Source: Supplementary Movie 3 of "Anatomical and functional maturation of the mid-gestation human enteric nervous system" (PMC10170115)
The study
The authors examine donated, non-diseased human fetal intestine from 13 to 23 postconceptional weeks (PCW). They describe the layout of the enteric nervous system by immunolabelling and film the movements of pieces of small intestine kept alive in an organ bath.

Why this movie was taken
It is one of a set of jejunum recordings at different ages (14, 18, 21 and 22 PCW). This one is a 30 mm segment of 21 PCW jejunum with no drug listed, pinned along its mesenteric border in circulating carbogenated Krebs solution at 37 °C and filmed from above with a monochrome camera. There is no label or stain: the pale horizontal band is the gut, on a dark background, in a single view with black bars above and below. Proximal is left, distal is right. The film covers 10 min, recorded at 3.75 frames/s and played at 20x speed; many of the file's frames are repeats. No clock or scale bar is visible in the frames supplied.

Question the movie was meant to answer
Does the diameter of the gut segment change over time, where do any changes start, and do they travel, and if so in which direction?

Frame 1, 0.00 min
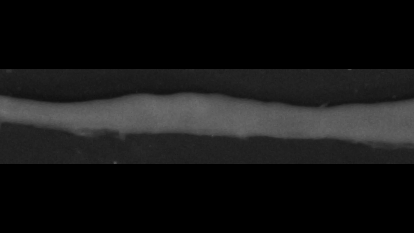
This is a living tube of fetal jejunum whose diameter is set by its muscle coat. Circular smooth muscle narrows the lumen and longitudinal muscle shortens the wall, with myenteric neurons and glia between the two layers and a submucosal plexus closer to the mucosa. In the mature intestine, interstitial cells of Cajal pace the muscle with slow waves, while excitatory and inhibitory motor neurons shape the contractions into mixing or propulsion. At 21 PCW these parts are still maturing, so movement could be largely myogenic, neurally driven or both. With no drug listed, the recording probes spontaneous activity: whether rings of muscle contract, where they start, and whether they travel proximally or distally. It cannot by itself separate nerve from muscle as the source.

At the start, the segment has uneven calibre: it is slim near the proximal end, broadest just proximal to its middle, narrower again about three-quarters of the way along, and wider at the distal end. A shallow dip in the free border within the broad region could be a weak circular contraction. Ragged tissue along the opposite border is probably mesenteric remnant. One frame cannot tell active tone from resting shape, luminal content or pinning, so these narrowings are only candidate contractions.

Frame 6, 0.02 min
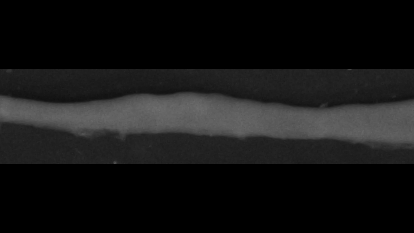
The jejunum shows no resolvable contraction over this short interval. The slim proximal part, the broad region, the narrower part three-quarters of the way along and the wider distal end all keep their places and very nearly their calibre. At the distal end, the free and mesenteric borders shift slightly together, which suggests the wall was displaced, perhaps by bath flow or a pull from neighbouring tissue, rather than squeezed by its circular muscle.

The shallow dip in the free border also stays put, so nothing yet supports reading it as a travelling contraction. It could still be a sustained local ring of tone or simply resting shape. Because smooth muscle develops force and relaxes slowly, stillness over so brief a gap says little about whether this gut is active. It mainly provides a baseline for later changes in diameter.

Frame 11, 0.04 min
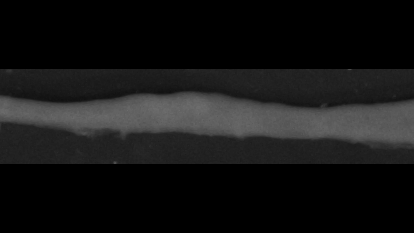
The jejunum has probably begun a weak phasic contraction. On the proximal shoulder of the broad region the tube narrows by about 3% as the mesenteric border moves in while the free border stays put. The narrowing continues distally where the mesenteric border runs almost level, so a slide of sloping wall cannot explain all of it, and circular muscle is the likelier cause. There is no sharp ring: the squeeze is shallow and spread along the shoulder.

The mesenteric remnants flanking the broad region also draw together, the proximal one moving distally and the distal one proximally, so the wall between them has shortened by roughly 3% since the start. That fits longitudinal muscle shortening alongside the circular squeeze, though wall pulled by the narrowing next to it could look the same. The shallow dip within the broad region neither deepens nor travels. Nothing here separates neural from myogenic drive.

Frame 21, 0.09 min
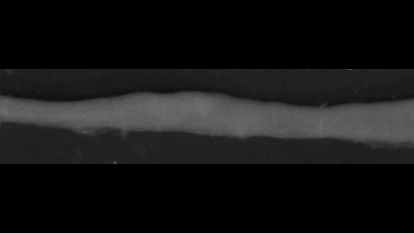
The proximal shoulder passes through the narrow phase of its weak contraction. The mesenteric border moves toward the free side faster than the free border does, so the tube is at its slimmest, about 5% below its starting width, early in this interval and only starts to refill by its end. Circular muscle is therefore squeezing here, although gently, and the sideways shift of both borders is added on top.

As the shoulder narrows, the distal crest and the wall beside it widen by about 2%. Luminal contents are probably being pushed the short distance from one to the other. The wall between the mesenteric remnants stays about 2-3% shorter than at the start, which keeps longitudinal muscle as a possible partner.

The dip in the broad region neither deepens nor travels, so it still fits resting shape or steady tone. The narrowing is broad, and one phase of it gives no direction.

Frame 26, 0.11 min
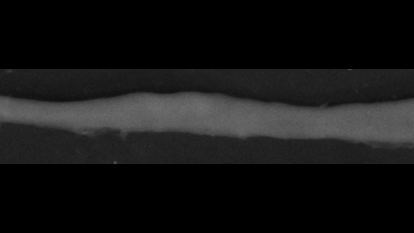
Circular muscle on the proximal shoulder is now relaxing, and the tube there regains about 2-3% of its width while the wall around the distal crest slims slightly. The borders therefore do not hold their separation. They have nearly returned to the starting calibre, so shoulder and crest have been through most of one shallow squeeze and refill in a little over 6 s.

The mesenteric remnant beside the shoulder moves slightly back proximally and the distance between the flanking remnants lengthens again. Shortening that reverses together with the narrowing is better explained by muscle relaxing than by limp tissue swaying in the bath, although its ragged tips may also drift with the flow.

The shallow dip in the broad region and the narrower part three-quarters of the way along stay where they were. The activity so far is a weak, diffuse phasic contraction with no ring to trace.

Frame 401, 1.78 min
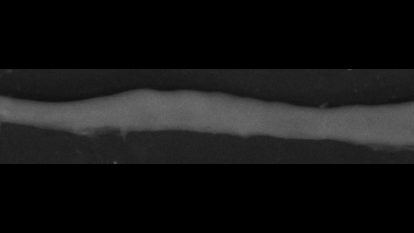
The jejunum has made its first lasting change of calibre, and the change is a local widening. At the proximal crest of the broad region, the free border bulges further out while the mesenteric border moves only slightly the same way, making the tube about 7-8% wider. The widening builds mostly over the first minute and then persists, so it is separate from the rhythm, which still moves this wall to and fro by several percent of the gut's width about every 7 s.

Circular muscle here has probably relaxed, or luminal fluid has been pushed in and stretched it. The distal crest is about 3% narrower, so some contents may have come from there. Nearby mesenteric tags keep almost the same spacing, which argues against marked longitudinal shortening. The dip beside the crest looks sharper because the crest has risen, not because circular muscle has pinched inward. The slim proximal part and the distal narrowing keep nearly the same calibre, and no ring is seen travelling.

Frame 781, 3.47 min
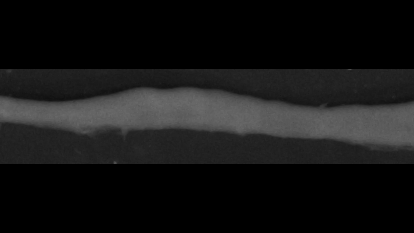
The broad region has now widened on the distal side of its dip as well. Both borders of the distal crest lie further toward the free side, but the free border has moved more, leaving this part about 3–4% wider. That difference is small but holds while the wall sways. The proximal crest keeps its earlier width, so more of the region is distended and the dip now sits between two comparable bulges. Circular muscle has probably lost tone here, or luminal fluid has redistributed into it. The dip could be a faint band of retained tone, since it has not travelled.

The sway moves both borders by several percent of gut width about every 7 s, while calibre changes by only 1–2% in each cycle. The flanking mesenteric remnants have come about 4% closer, so longitudinal muscle has probably begun to shorten this region, although bath flow could add to the sway. The slim proximal part and distal narrowing stay nearly constant, so no fluid source is evident. Distension appeared first proximally and later distally, but no narrowing ring accompanied it.

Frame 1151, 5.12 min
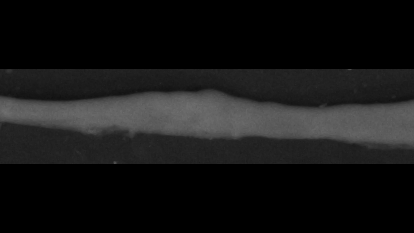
Circular muscle has produced its first distinct rings in this interval. From about 4.5 min a sharp two-sided pinch formed just proximal to the peak of the distal crest and recurred roughly every 7 s, four times, narrowing the tube by up to about 18% and largely relaxing in between. Each pinch tended to form a little further distally, about a quarter of a gut width in all, while nearby mesenteric remnants shifted much less. By 5.12 min it had faded to a faint dip.

The wall at that site had widened by about 8% just before the first ring, so stretch may have triggered it. Distal to the ring, the tube then swelled by about 13%, probably as contents were pushed ahead.

The remnants flanking the broad region have drawn about 8% closer. Longitudinal muscle shortening is the likely cause and would crowd contents into a shorter length; passive recoil remains possible. The proximal crest is slightly slimmer and the distal narrowing keeps its calibre. The ring therefore has an origin inside the broad region and a slight distal drift.

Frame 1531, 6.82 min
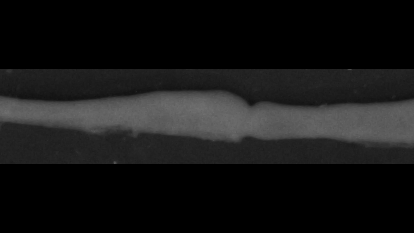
Circular muscle is firing a ring about every 7 s, and successive rings form further and further distally. After a short lull, pinches resumed at about 5.35 min in the swollen distal crest, crossed the distal mesenteric remnant near 6 min, where they were shallow, and have deepened on the distal shoulder to narrow the tube by almost 20%. The site has advanced a little over one gut width in about a minute and a half while that remnant barely moved, so contraction is recruited at new places along the wall rather than carried with it. Each pinch largely relaxes before the next, so propagation is slow and stepwise, much slower than a single contraction sweeping past.

The wall just proximal to the ring has swollen by 8–12%, so the ring has overtaken the distension instead of sweeping it ahead. Contents are probably held behind partial closure.

The proximal shoulder also narrows rhythmically at the same rate, and each narrowing reaches the distal part of the broad region 1–2 s later. Slow-wave pacing by interstitial cells and muscle is plausible. The remnants are about 5% closer again, so the shortening has increased.

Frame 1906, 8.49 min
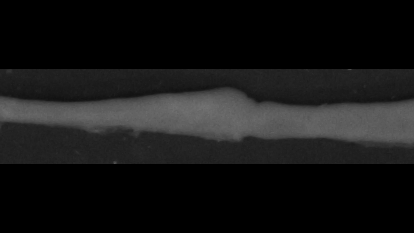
The ring continues to recur about every 7 s and has finished its distal advance. It deepened to about 22% narrowing near 7.0 min, moved roughly another quarter of a gut width by 7.5 min, then nearly vanished for a few cycles. From about 8 min it returned close to the same place as a shallower pinch of 8–13%, drawing in both borders. Its site is now almost stationary, so the slow distal migration has stalled on the distal shoulder.

Circular muscle has probably regained tone in the proximal half of the broad region, where the tube is about 10% narrower and tapers smoothly, while the distal crest is 6–10% wider. The mesenteric remnants keep nearly their spacing, so added longitudinal shortening does not explain this. Contents have probably moved distally into the crest and been held behind the ring; passive recoil of the stretched wall is also possible.

The wall just beyond the ring has not widened, so there is no sign of bulk passage. The contraction migrated distally without visibly emptying the swelling past itself.

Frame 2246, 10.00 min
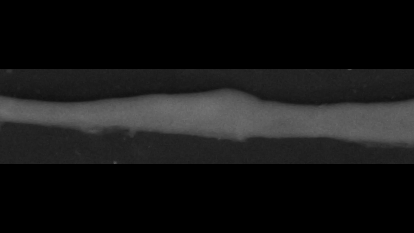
Circular muscle on the distal shoulder has relaxed, so the local ring is no longer resolvable. It faded cycle by cycle from about 11% narrowing at 8.6 min to nothing after about 9.6 min, drifting about a quarter of a gut width further distally as it weakened. The stepped free border is now a smooth slope, the opposing mesenteric notch has softened, and the tube there is 10–15% wider.

Rhythmic drive has not stopped. The proximal shoulder still narrows and refills by several percent of its width about eight times a minute. The loss of the ring therefore reflects weaker local contraction rather than a general pause; slow waves may be continuing below the threshold for a pinch at the ring's site.

Mesenteric remnants flanking the broad region have separated by about 5%, partly reversing the earlier shortening. Longitudinal muscle has probably eased, or the stretched neighbouring wall has pulled it back. The distal crest is slightly lower, and a gentle proximal bulge and dip have re-formed, so contents probably spread out locally. The slim proximal part and distal narrowing remain nearly unchanged.

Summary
Circular muscle sets the calibre of this fetal jejunum and longitudinal muscle its length, with pacing cells and enteric nerves as possible controllers. The gut moved on two timescales. On the fast one, the proximal shoulder of the broad region narrowed and refilled about eight times a minute, weakly from the first seconds and more strongly after about 5 min. On the slow one, the proximal crest widened over the first two minutes, the distal crest followed, and the wall between the flanking mesenteric remnants shortened by about 15% between 2 and 7 min. From 4.5 min this rhythm became sharp rings that pinched both borders by up to about 20%. They formed at successively more distal places until about 7.5 min, stalled on the distal shoulder, weakened, and were gone by about 9.6 min, while the rhythm continued proximally and the shortening partly reversed.

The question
Diameter clearly changes, mainly in the broad region. The rings start just proximal to the peak of the distal crest at about 4.5 min. Their site then migrates proximal to distal by about two gut widths in three minutes, with a lull near 5.0–5.3 min, and crosses a mesenteric remnant that moves far less, so the contraction travels along the wall. It travels slowly and in steps, one pinch every 7 s, and dies out locally without crossing the whole segment. No ring was seen moving proximally over any distance. Within single cycles the gentler narrowing also reaches the distal part of the broad region 1–2 s after the proximal shoulder, which suggests faster distal spread, though its amplitude is only a few percent of the width. Bulk passage of contents past the ring was not seen.

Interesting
First, the rate stays near eight per minute while tone, ring depth and ring site all change, so pacing and tone are probably controlled separately. Recordings of other preparations in this study cycle at different rates, about four to six per minute, which argues against a circulation pump shared by the set-up. A 21 PCW duodenum in tetrodotoxin still contracts rhythmically at about four per minute. In mouse intestine, contractions at slow-wave frequency persist when nerves are blocked, while their clustering into bouts needs nerves (PMC7817771), and early embryonic contractions are purely myogenic (PMC11363105). Muscle or interstitial cells probably set the beat here, with moderate confidence; whether nerves decide when and where it becomes a ring is open. Tetrodotoxin on this same segment, then nifedipine, would test both.

Second, the wall widened by about 8% where the first ring formed, just before it formed. Stretch may have triggered it, but low confidence is due, since shortening occurred together with the widening. Controlled distension with length held fixed would test this.

Third, the ring overtook the swelling and then stalled, leaving the distended crest behind it. Closure of at most about 22% may be too weak to propel contents, and the slim proximal part and distal narrowing may lack the excitability to sustain it or be held by pinning. Multi-site diameter maps with calcium imaging and repinning would help distinguish these.

